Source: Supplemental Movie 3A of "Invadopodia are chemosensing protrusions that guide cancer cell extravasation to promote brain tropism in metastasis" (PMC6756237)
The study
The authors inject fluorescent human breast cancer cells into the veins of day 13 chick embryos and film them live in the chorioallantoic membrane (CAM). They compare control cells with cells depleted of the kinase PAK1 by shRNA, to test its role in invadopodia, the actin-rich protrusions used in leaving blood vessels.

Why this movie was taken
It belongs to the set measuring protrusion behaviour of MDA-MB-231 cells in vivo. The file has no specific caption, so it is unsure whether this cell is control or PAK1 shRNA. Single confocal panel. The cancer cell is green (ZsGreen). Red is probably injected lectin, which labels the vessel lining, and blue probably Hoechst, which labels nuclei; colours are inferred from the methods. For this assay the methods give imaging from about 3 h after injection, z-stacks every 30 s for 30 min, shown as maximum projections; the 378 frames here do not obviously fit that, so the interval is unknown. No clock or scale bar is visible.

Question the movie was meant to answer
Does the outline of the cancer cell change over time, and if so where, in which direction and how fast?

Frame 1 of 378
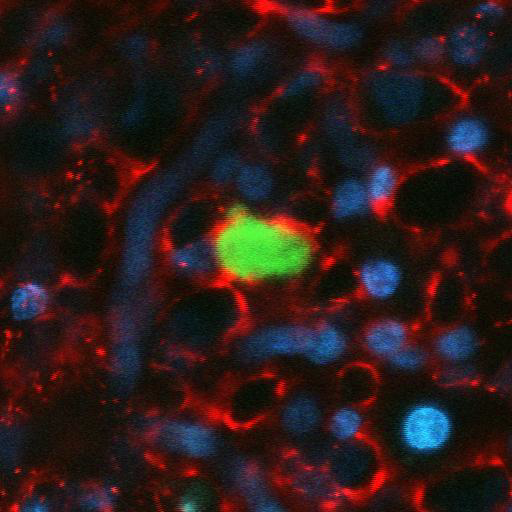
A human breast cancer cell sits lodged in the capillary bed of the chick CAM, a dense vascular sheet that serves the embryo's gas exchange. Arrest in such narrow vessels is usually the step before extravasation, when a tumour cell must breach the endothelium and its basement membrane. In other work, invadopodia do this: actin polymerisation drives a protrusion outward while proteases such as MT1-MMP degrade matrix. PAK1 regulates actin and contractility, so its loss could alter how protrusions form, persist or retract; whether this cell lacks PAK1 is unknown.

At this moment the cell is compact and ovoid, with one short, blunt bulge and no long process. The presumed lectin signal hugs much of its margin, fitting a cell pressed against endothelium and probably still inside the vessel, though one projection cannot prove that. ZsGreen fills the cell body, so it reports outline, not actin or proteolysis; the bulge could be an early invadopodium, a bleb, or a shape moulded by the vessel wall. Around it, lectin-lined rings mark the plexus, and the Hoechst-stained nuclei probably belong to endothelium, stroma and the chick's nucleated blood cells. Whether the bulge extends, retracts or stays put will help separate these readings.

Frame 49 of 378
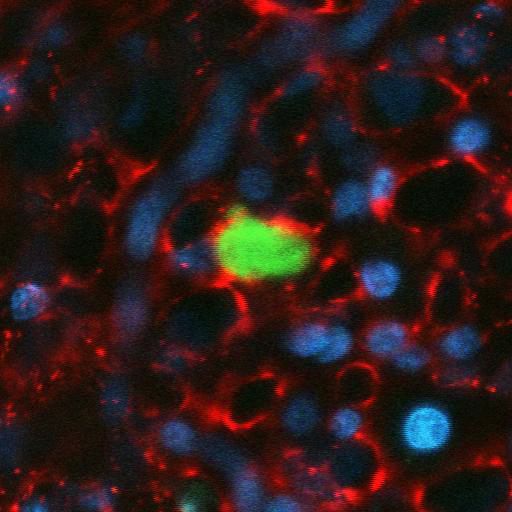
The cancer cell holds its shape while blood keeps moving around it. Its body and blunt bulge keep the same position and extent, with no clear extension, retraction or crawling. A bulge this steady fits a bleb less well, since blebs usually swell and retract within a minute or so, but with the frame interval unknown none of the earlier readings is excluded.

Perfusion continues: in the channel flanking the cell, elongated Hoechst signals shift and break up from frame to frame, as expected of nucleated chick blood cells smeared by flow during scanning. In the channel just below the cancer cell, a streak gives way to a compact pair of nuclei that then barely moves, probably because a blood cell has slowed or lodged beside another. The streaming cells pass between the lectin-lined rings, so some rings may enclose tissue islands of the capillary plexus rather than open lumens.

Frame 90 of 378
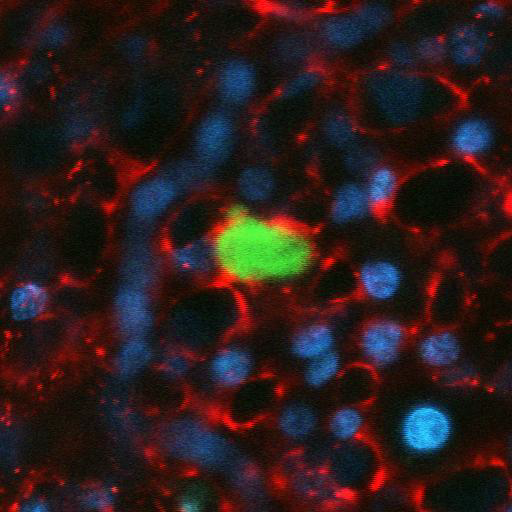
The cancer cell stays arrested while the blood cells around it move by fits and starts. Its body and blunt bulge keep their outline, and the lectin-lined wall against it does not gap or shift, so there is no sign of extension, retraction or breach. The bulge still reads best as a stable protrusion or a wall-moulded shape, but if the frames are closely spaced, this stillness says little about slower invadopodium growth.

The paired nuclei below the cancer cell stay nearly still for most of the interval, then tilt over its last few frames while neighbouring nuclei shift. At the same time a dim nucleus appears in a narrow gap between two smaller lectin-lined rings, overlapping the bright lectin there, and at the end a bright nucleus lies just beyond that gap, still well short of the pair. It is probably the same cell coming through, though the step falls between frames. The pair is therefore probably held up only temporarily and loosened by the same pressure change that pushed this cell forward. In the flanking channel, nuclei alternate between continuous streaks and separate beads, fitting uneven, perhaps pulsatile flow. The cancer cell does not yield to it, so it is either firmly wedged or adherent, or sheltered from the main stream.

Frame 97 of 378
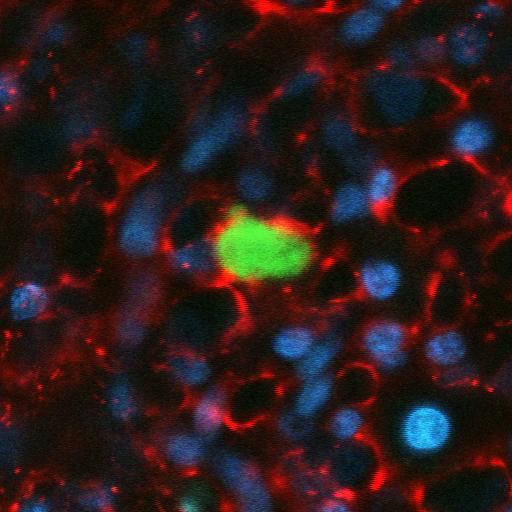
Blood cells are shuttling around a small lectin-ringed area below the cancer cell, which itself keeps its body and blunt bulge unchanged. Their movement comes in steps. The nucleus waiting just beyond the narrow gap most likely moves on to the stalled pair, because at the first jump a smear links its place to a new nucleus beside the pair, while an elongated nucleus now occupies the gap. That second cell then creeps the other way, toward the channel beneath, and ends overlapping the bright lectin at the gap's lower mouth as another nucleus appears between the gap and the flanking channel. On the ring's far side, the front nuclei also slide down toward the channel beneath at the second jump.

Both routes change at the same two moments, so a shared pressure change probably drives them. The backward creep suggests that pressure across this small loop can reverse, with cell deformation limiting passage in between. Traffic on both sides strengthens the reading of this ring as a tissue island. Some passing cells also carry lectin signal, so that label may not mark endothelium alone.

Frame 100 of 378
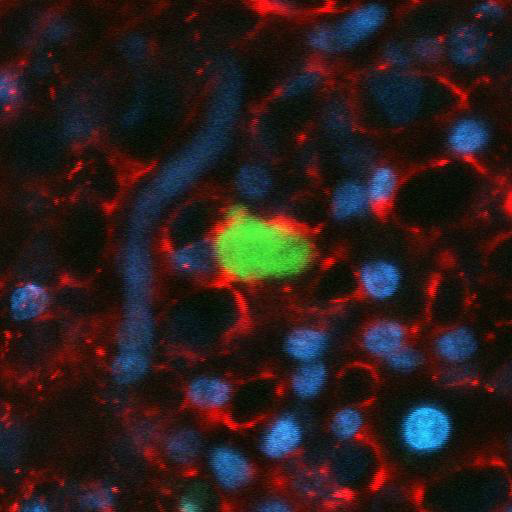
Blood cells take another sudden step through the plexus, and the cancer cell again does not respond. The nuclei beside the lectin-lined island below it barely move at first. In the next frame, those on its far side smear into one continuous streak along the wall, while the nucleus waiting upstream on the near side jumps into the narrow gap. By the last frame they are compact again, so the surge was brief and the cells have probably stalled once more.

Nuclei in neighbouring channels also shift around this time, strengthening the idea of a shared pressure change rather than one local plug giving way. The flanking channel keeps streaming, so it probably offers less resistance. The bright lectin patch at the gap stays put as nuclei change places, so it probably belongs to the vessel wall, weakening my earlier reading that passing cells carry the label.

The cancer cell's body and blunt bulge keep their outline through the surge, consistent with firm lodging or shelter from flow.

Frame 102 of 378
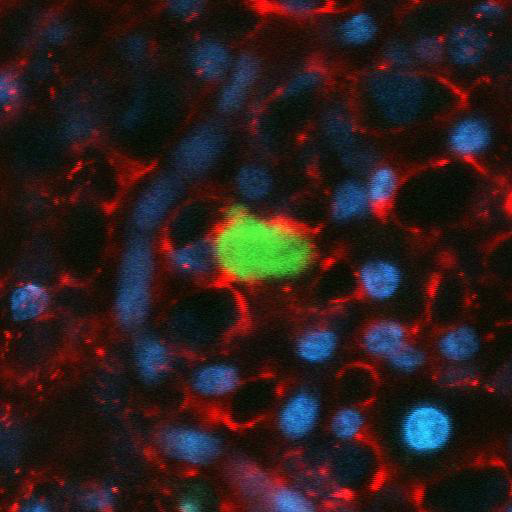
Flow surges again past the lectin-ringed island below the cancer cell, so the stall I inferred in the last note lasted only about a frame. On the island's far side, the touching nuclei smear along the wall and then reappear as two well-separated nuclei, fewer than before, so at least one blood cell has probably moved on. Nuclei in the channel beneath smear at the same time, supporting a shared pressure pulse.

The nucleus on the near side shifts only slightly along the island's upper edge and does not pass the narrow gap. The same pulse therefore probably moves cells on the open side while the tighter side resists. In the flanking channel, the continuous streak breaks into separate elongated beads, suggesting slower flow as the pulse fades. Heartbeat-driven flow sampled at intervals could produce this stop-and-go, but the unknown frame interval prevents a test.

The cancer cell's body and blunt bulge keep their outline, with no visible protrusive response.

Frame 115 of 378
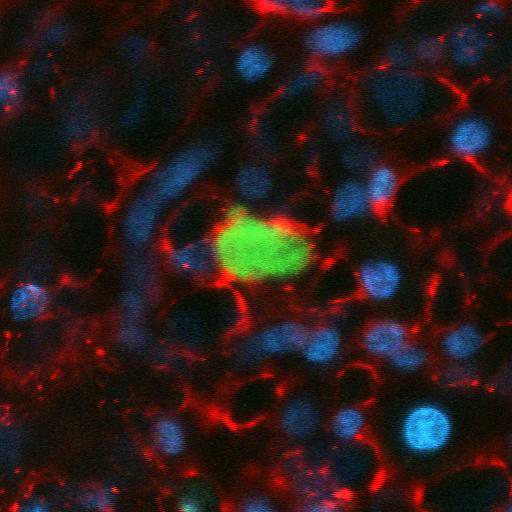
A blood cell now gets through the tight passage between the lectin-lined rings below the cancer cell, so that route resists flow but is not blocked. Its nucleus tilts and edges along the island's upper wall, then lengthens as it enters the gap. It slides clear and ends up stretched against the nucleus ahead, which barely moves. The elongation suggests that squeezing by the walls limits its speed, although motion during scanning could add to it.

Before this passage, the nucleus beside the island's other end elongates and leaves as a smear toward the channel beneath. That fits the two routes rejoining around a tissue island, and its exit may have helped the gap to clear. A dim, round nucleus then remains in its place without moving, probably a resident cell slightly out of focus.

Streaks in the channel beneath finally give way to one compact nucleus, suggesting slower flow there. The cancer cell's body and blunt bulge still neither extend nor retract.

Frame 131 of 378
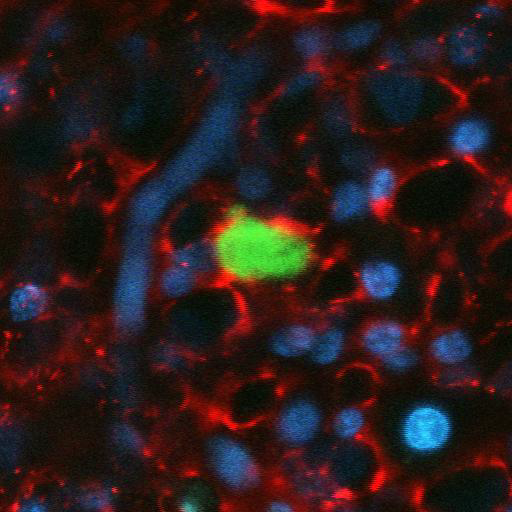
A blood cell has entered the narrow space between the flanking channel and the cancer cell, the first sign that blood can reach this spot. Its compact nucleus, absent until the end of the interval, sits between two lectin-lined rings, beside the stationary nucleus next to the cancer cell. Earlier, a smear in the channel bent briefly toward the same space. This is probably a side branch, and the cancer cell may be lodged in or near it, which would shelter it from the main stream. A cell passing just above or below it would look similar.

Meanwhile, the flanking stream breaks into separate nuclei and finally returns to a long streak, so its flow still varies.

Farther along, an elongated nucleus moves into the place of the dim one I called resident, then rounds up and stays. That weakens my reading: this may be a pocket where blood cells pause.

The cancer cell's body and blunt bulge remain unchanged, with no visible protrusive response.

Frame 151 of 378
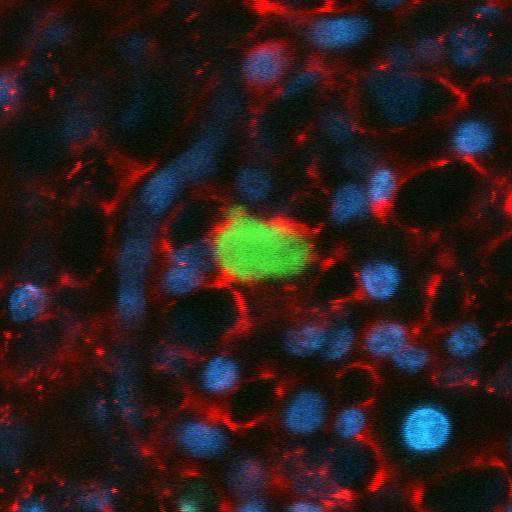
A blood cell has joined the row of nuclei below the cancer cell, linking that row to the lower channel. Traffic in the channel first alternates between smears and compact nuclei. Then a nucleus presses against the lectin-rich wall beside a small island as the row smears, and next a compact nucleus sits on the island's other side. It is probably the same cell pushed through, but the crossing falls between frames. The row ahead has shifted slightly away from it, fitting one pressure pulse moving the file.

A nucleus with a lectin-positive rim arrives beside the upper flanking channel and lingers while other cells stream past. It is probably a slow or adherent blood cell, perhaps a leukocyte, which revives my earlier idea that lectin also labels some moving cells.

The nucleus that entered the space beside the cancer cell stays put, supporting slow flow there. The cancer cell's body and blunt bulge still neither extend nor retract.

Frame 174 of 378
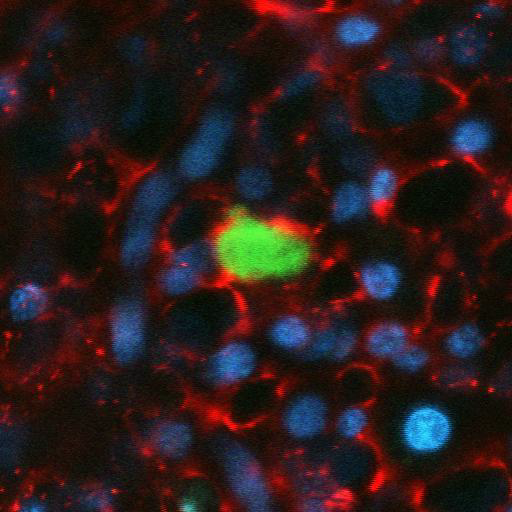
The small passage below the cancer cell carries a procession of blood cells, so the link I described last time is a working route. The nucleus waiting beside the small lectin-ringed island jumps through to the back of the row, and a dimmer one takes its place. A surge then smears nuclei through the gap, leaving one compact behind the row. Another nucleus appears upstream and creeps forward, elongated and tilted between the two ring walls, as if squeezing. The nuclei at the row's front barely move, so cells probably leave by a side branch or out of focus.

The cell with the lectin-positive rim leaves its place beside the upper channel, and a stretched, lectin-positive cell then appears in the neighbouring vessel. If it is the same cell, it was only briefly held, not firmly adherent.

The flanking stream ends as separate elongated nuclei, suggesting slower flow. The nucleus beside the cancer cell stays, and the cancer cell's body and bulge remain unchanged despite the traffic.

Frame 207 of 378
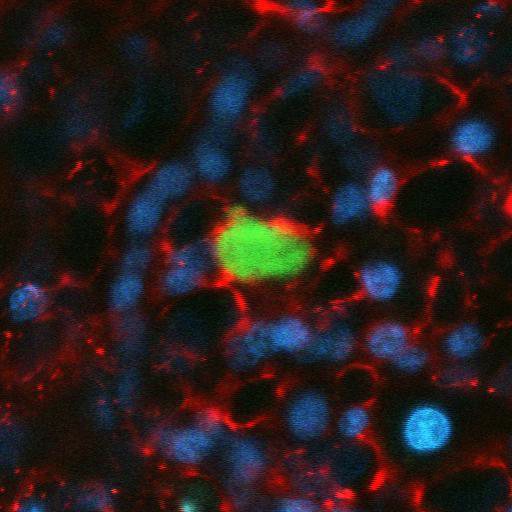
The procession below the cancer cell has slowed to a single arrival. The nucleus waiting between the two ring walls first shifts back a little and rounds up, then moves through to the rear of the row and blurs against the nucleus ahead, which holds its place. It stays there, sometimes compact and sometimes smeared, so this cell is probably being nudged by pressure pulses but stopped by the cell in front. No compact nucleus replaces it in the gap, although the lower channel still carries blood cells, alternating between separate nuclei and smears. Backed-up cells may be raising this branch's resistance and diverting flow past its entrance, which would make the route I called working an intermittent one.

A lectin-bright body appears briefly in the vessel above the flanking channel and is then gone, again supporting label on some circulating cells. The flanking stream still fluctuates, while the cancer cell's body and bulge neither extend nor retract.

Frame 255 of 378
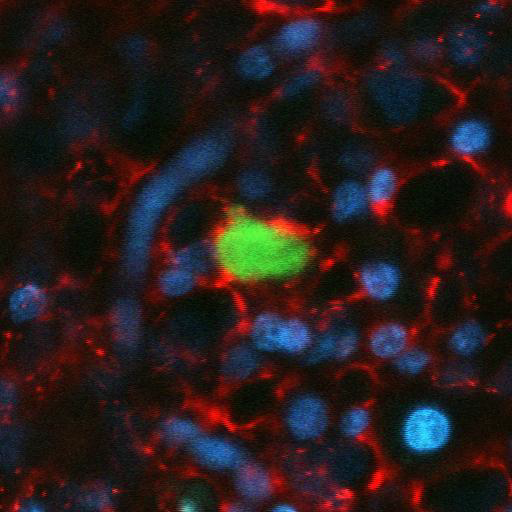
Blood cells are using the passage below the cancer cell again, so any diversion away from its entrance was temporary. The cell at the rear of the row packs against the one ahead, and the two eventually appear as touching nuclei that stay in place. Behind them, a nucleus occupies the gap between the two ring walls, stretches dimly along it, and a compact one then appears nearer the entrance. Later a single rounded nucleus sits just behind the pair. It is probably one of these cells, although their identities cannot be followed across every step. The gap can therefore refill while the row ahead barely advances, which fits slow, pressure-driven queuing against a partial downstream obstruction.

The flanking channel breaks from a streak into separate nuclei and back again, so its flow still fluctuates independently of this queue's slow progress. The nucleus beside the cancer cell remains, supporting its shelter from the main stream. The cancer cell does not extend, but its bulge is slowly fading. Relative to the cell body, the bulge's ZsGreen signal is now about a quarter lower than at the start, while its tip has moved by no more than about 1% of the cell's length. Less cytoplasm in the bulge or a small change of focus would both do this, and uniform bleaching would not.

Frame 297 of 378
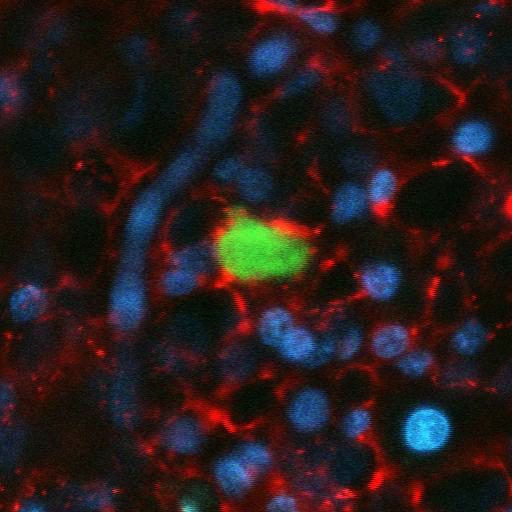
A blood cell has moved in beside the dim nucleus just above the cancer cell's bulge, probably leaving the flanking channel by a side branch. A nucleus absent early in this interval appears between channel and resident nucleus, then stays while the main stream passes. The space near the bulge may therefore be another slow-flow pocket, although overlap in depth could mimic this.

Below the cancer cell, the rounded nucleus behind the queued pair stays tucked against it, then disappears without the pair advancing. It probably slipped back or out of focus, suggesting that cells in a blocked branch need not leave forward. The pair later tilts abruptly, a small rearrangement rather than clear release.

The flanking and lower channels both show separate nuclei at one point, but later the former streaks while the latter holds compact nuclei. Shared pressure pulses thus explain only part of the traffic; local resistance probably matters too. The cancer cell still sends nothing toward its new neighbour. Its bulge fades further, to about two thirds of its starting brightness relative to the body, and the margin on that side draws in very slightly while the opposite margin stays put. Slow partial withdrawal or a small focus change remain the likely readings.

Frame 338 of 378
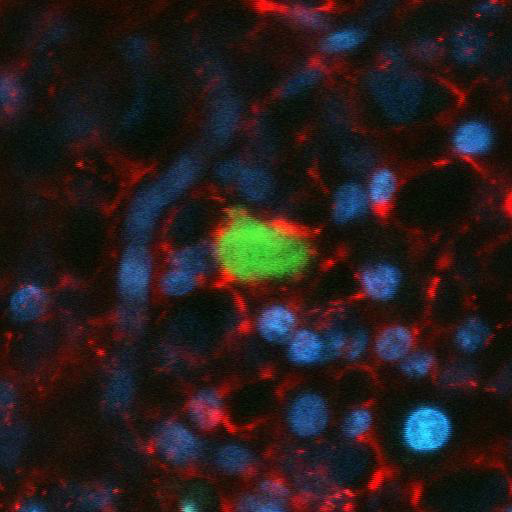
Another blood cell is working its way toward the passage below the cancer cell, so this branch is still being fed from the lower channel. Smears in that channel give way to a nucleus pressed against the lectin-rich wall of the small island. A nucleus overlapping the lectin signal then appears and lies farther up along the wall, with another behind it. The bright wall patch changes shape there, so the cell may be indenting the endothelium as it squeezes past, although it could instead carry lectin itself or shift the local focus.

Ahead, the queued pair separates early when its front cell edges forward, then stalls again, which fits slow yielding of the partial obstruction.

The small nucleus near the bulge is indistinct in several frames before reappearing, so my statement that it stays was too firm; cells may be exchanging there. The cancer cell's bulge shows no extension and no cycles of growth and retraction, only a continued slow fading, with its tip drawn in by roughly 1–2% of the cell's length since the start. The dark tissue islands nearby have widened slightly over the same period as their lectin walls dimmed, which favours a small focus change, although slow withdrawal remains possible.

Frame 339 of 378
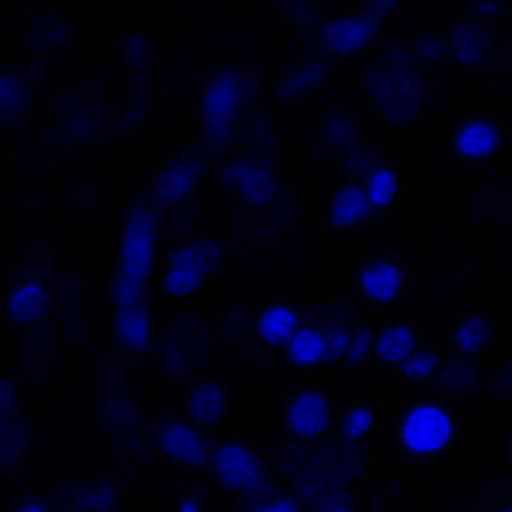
The movie now shows only the presumed Hoechst signal, so the cancer cell and vessel lining disappear because their channels are no longer displayed, not because the cell left or died. Its outline and bulge cannot be judged here.

Most nuclei match the preceding frame, including the queued pair and those beside the cancer cell, so the slow-flow branches are still held up. In the flanking channel, the near-continuous streak has become separate elongated nuclei, fitting another brief slowing of blood.

The nucleus by the small island's wall, earlier overlapped by lectin, is now a distinct, slightly oval body in nearly the same place. This confirms a cell there, but its mild elongation gives little support to my suggestion that it was squeezing past.

No distinct nucleus appears where the cancer cell lay. Its own nucleus may be poorly stained, perhaps because of limited dye uptake, or outside this optical section, so its absence says nothing about viability.

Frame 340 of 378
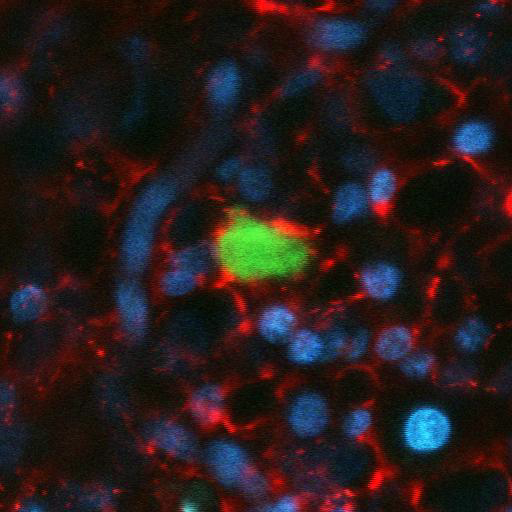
The cancer cell is still lodged where it was, its body and blunt bulge unchanged now that ZsGreen and lectin are displayed again. This confirms that its disappearance was only a channel change. The lectin-lined wall still hugs its margin without a visible gap, so there is no sign of breach.

Blood has surged in the flanking channel. Separate elongated nuclei have merged into a continuous streak through the bend, with one distinct nucleus at its lower end. The queued pair and the nuclei beside the cancer cell hold their places, so this pulse spares the slow branches, again pointing to higher local resistance there. By the small island, the nucleus again overlaps bright lectin at its lower edge. It has scarcely moved, so the cell is probably held against the wall, though it could carry the label itself.

Near the bulge, the small nucleus now stands apart from its dim neighbour, more likely a slight shift than a new arrival.

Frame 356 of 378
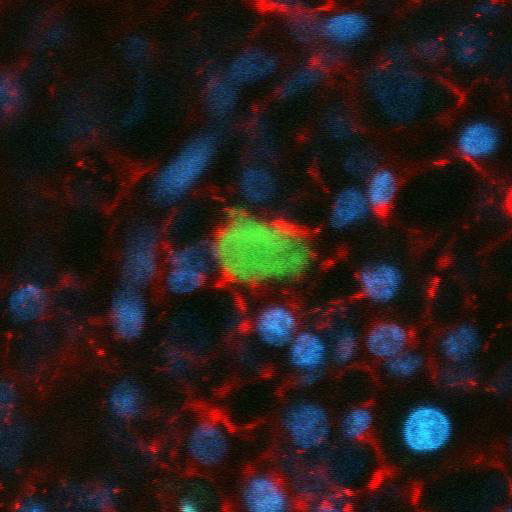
Blood cells exchange around the still-lodged cancer cell. The small nucleus above its bulge fades and is gone within the first few frames, while the dim neighbour stays. It left or slipped out of focus, supporting exchange in this pocket.

By the small island, the nucleus that overlapped the bright lectin ends as a rounded body farther from the wall, with the lectin left behind as a band along the wall. That favours lectin on endothelium, or material left on it, over label carried by the blood cell. The cell probably backed off toward the lower channel, although another could have replaced it.

In the flanking channel, the long streak splits into well-spaced, elongated nuclei, and one appears beyond the bend, fitting slower flow and a likely connection to the lower channel. The queued pair barely moves, but the two dim nuclei ahead of it become one, so a cell may have left there.

The cancer cell's outline shows no step in either direction during this short interval. Its bulge simply continues its slow fading, to about 60% of its starting brightness relative to the body.

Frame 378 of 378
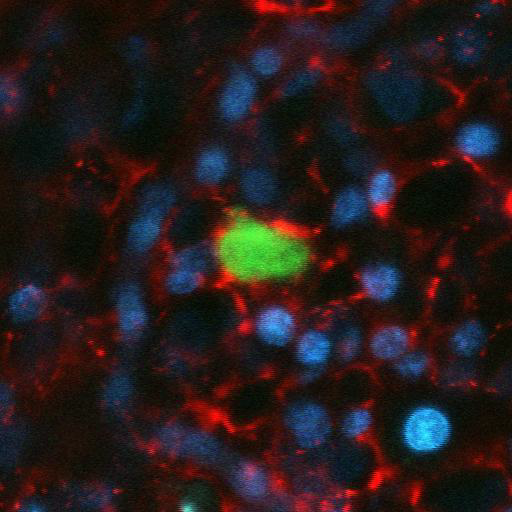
The cancer cell ends the movie still lodged, while blood flows past on one side and queues on the other. It has not grown a process or crawled. The one lasting change is small and inward: the bulge keeps only about 60% of its starting ZsGreen brightness relative to the body, its tip has drawn in by about 2% of the cell's length, and the opposite margin has hardly moved. Slow partial withdrawal would do this, but so would a small focus change, which the widening of nearby dark tissue islands also suggests. The lectin-lined wall never visibly gaps. ZsGreen cannot exclude a thin or out-of-plane invadopodium, and with the interval and PAK1 status unknown, this behaviour cannot be tied to PAK1.

In the flanking channel, long nuclei fuse into a near-continuous streak, then end as separate, shorter ones, probably because flow slowed again. Nuclei and smears now trace the bend into the lower channel, strengthening their connection. At the very end, a round nucleus sits on the channel's cancer-cell side near the bulge. It may be entering the slow pocket again, or merely lying beside its entrance.

The queued nuclei shift only slightly, consistent with persistent higher resistance in that branch.

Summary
A human breast cancer cell stays lodged in the chick CAM capillary plexus throughout, while nucleated blood cells pass through neighbouring channels. Lectin hugs much of its margin, so it is probably still intravascular, and no wall gap is seen. The flanking channel alternates between streaks (frame 100) and separate nuclei (frames 174, 378), fitting variable flow.

The branches below behave differently. At frames 97–102 blood cells move in abrupt, partly shared steps around a lectin-ringed area, probably one of the non-perfused tissue islands that CAM capillaries encircle (PMC8669669). One cell in the narrow gap even creeps back before frame 97. By frame 115 one squeezes through, and by frame 174 a procession is using the passage. Cells had queued here before frame 90; from about frame 207 they queue again, and two queued nuclei are nearly still from frame 338 to 378. A pressure pulse shared across the network, combined with local resistance, would explain this. The queue and a fixed tissue nucleus tremble together about every 2.2–2.3 frames, which fits a regular pulse, although its true rate cannot be read without the interval. A nucleus entering the space beside the cancer cell by frame 131 suggests a sheltered pocket. Frame 339 displays only the Hoechst channel. Real times are unknown.

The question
The outline barely changes, and what change there is runs inward. The cell extends nothing and does not crawl. Its single bulge fades gradually, from about 44% of the body's ZsGreen brightness at the start to about 26% at the end, and after allowing for tissue drift its tip draws in by about 2% of the cell's length over the whole movie. The flank on that side draws in similarly, while the opposite margin hardly moves. Uniform bleaching would not move the edges. Slow partial withdrawal would, but so would a small focus change, and nearby dark tissue islands widen over the same period, so I favour focus without excluding withdrawal. No speed per minute can be given.

The movie answers partly: it clearly excludes large protrusion or migration in the visible plane, but not thin or out-of-plane invadopodia. ZsGreen reports neither actin nor proteolysis. In other work PAK1 promotes invadopodia turnover, and impairing this pathway makes invadopodia longer-lived but cells less invasive (PMC5388532). A persistent bulge could therefore matter, but with PAK1 status, frame interval and the bulge's identity unknown, this cell says nothing about PAK1's role. In the companion Movie 3B, branched cells with ragged processes do change shape, so this cell's quietness is not general to the assay.

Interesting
1. Blood cells queue near the lodged cancer cell while the flanking stream continues. The cancer cell may raise branch resistance, or the branch may already be narrow. The queue is well supported; its cause is a guess. Volumetric flow mapping before and after arrest, with inert beads as control, would test it.

2. The lectin-lined walls become more broken and dimmer by frames 338–378, by about 13% across the field and 20% along the ring wall below the cancer cell, whereas the bright wall against the cancer cell's bulge side keeps its signal. Uniform bleaching alone fits this poorly; focus drift is likely, and lectin uptake or shedding is possible. My confidence is low. Re-injecting lectin, tracking z and labelling endosomes would separate these.

3. A faint body with a bright spot, apparently including ZsGreen-channel signal, stays below the channels throughout. It could be tumour debris inside a phagocyte, an out-of-focus tumour cell or autofluorescence. Its persistence is clear, its identity very uncertain. Spectral imaging, a deeper z-stack, a macrophage marker and uninjected embryos would distinguish them.

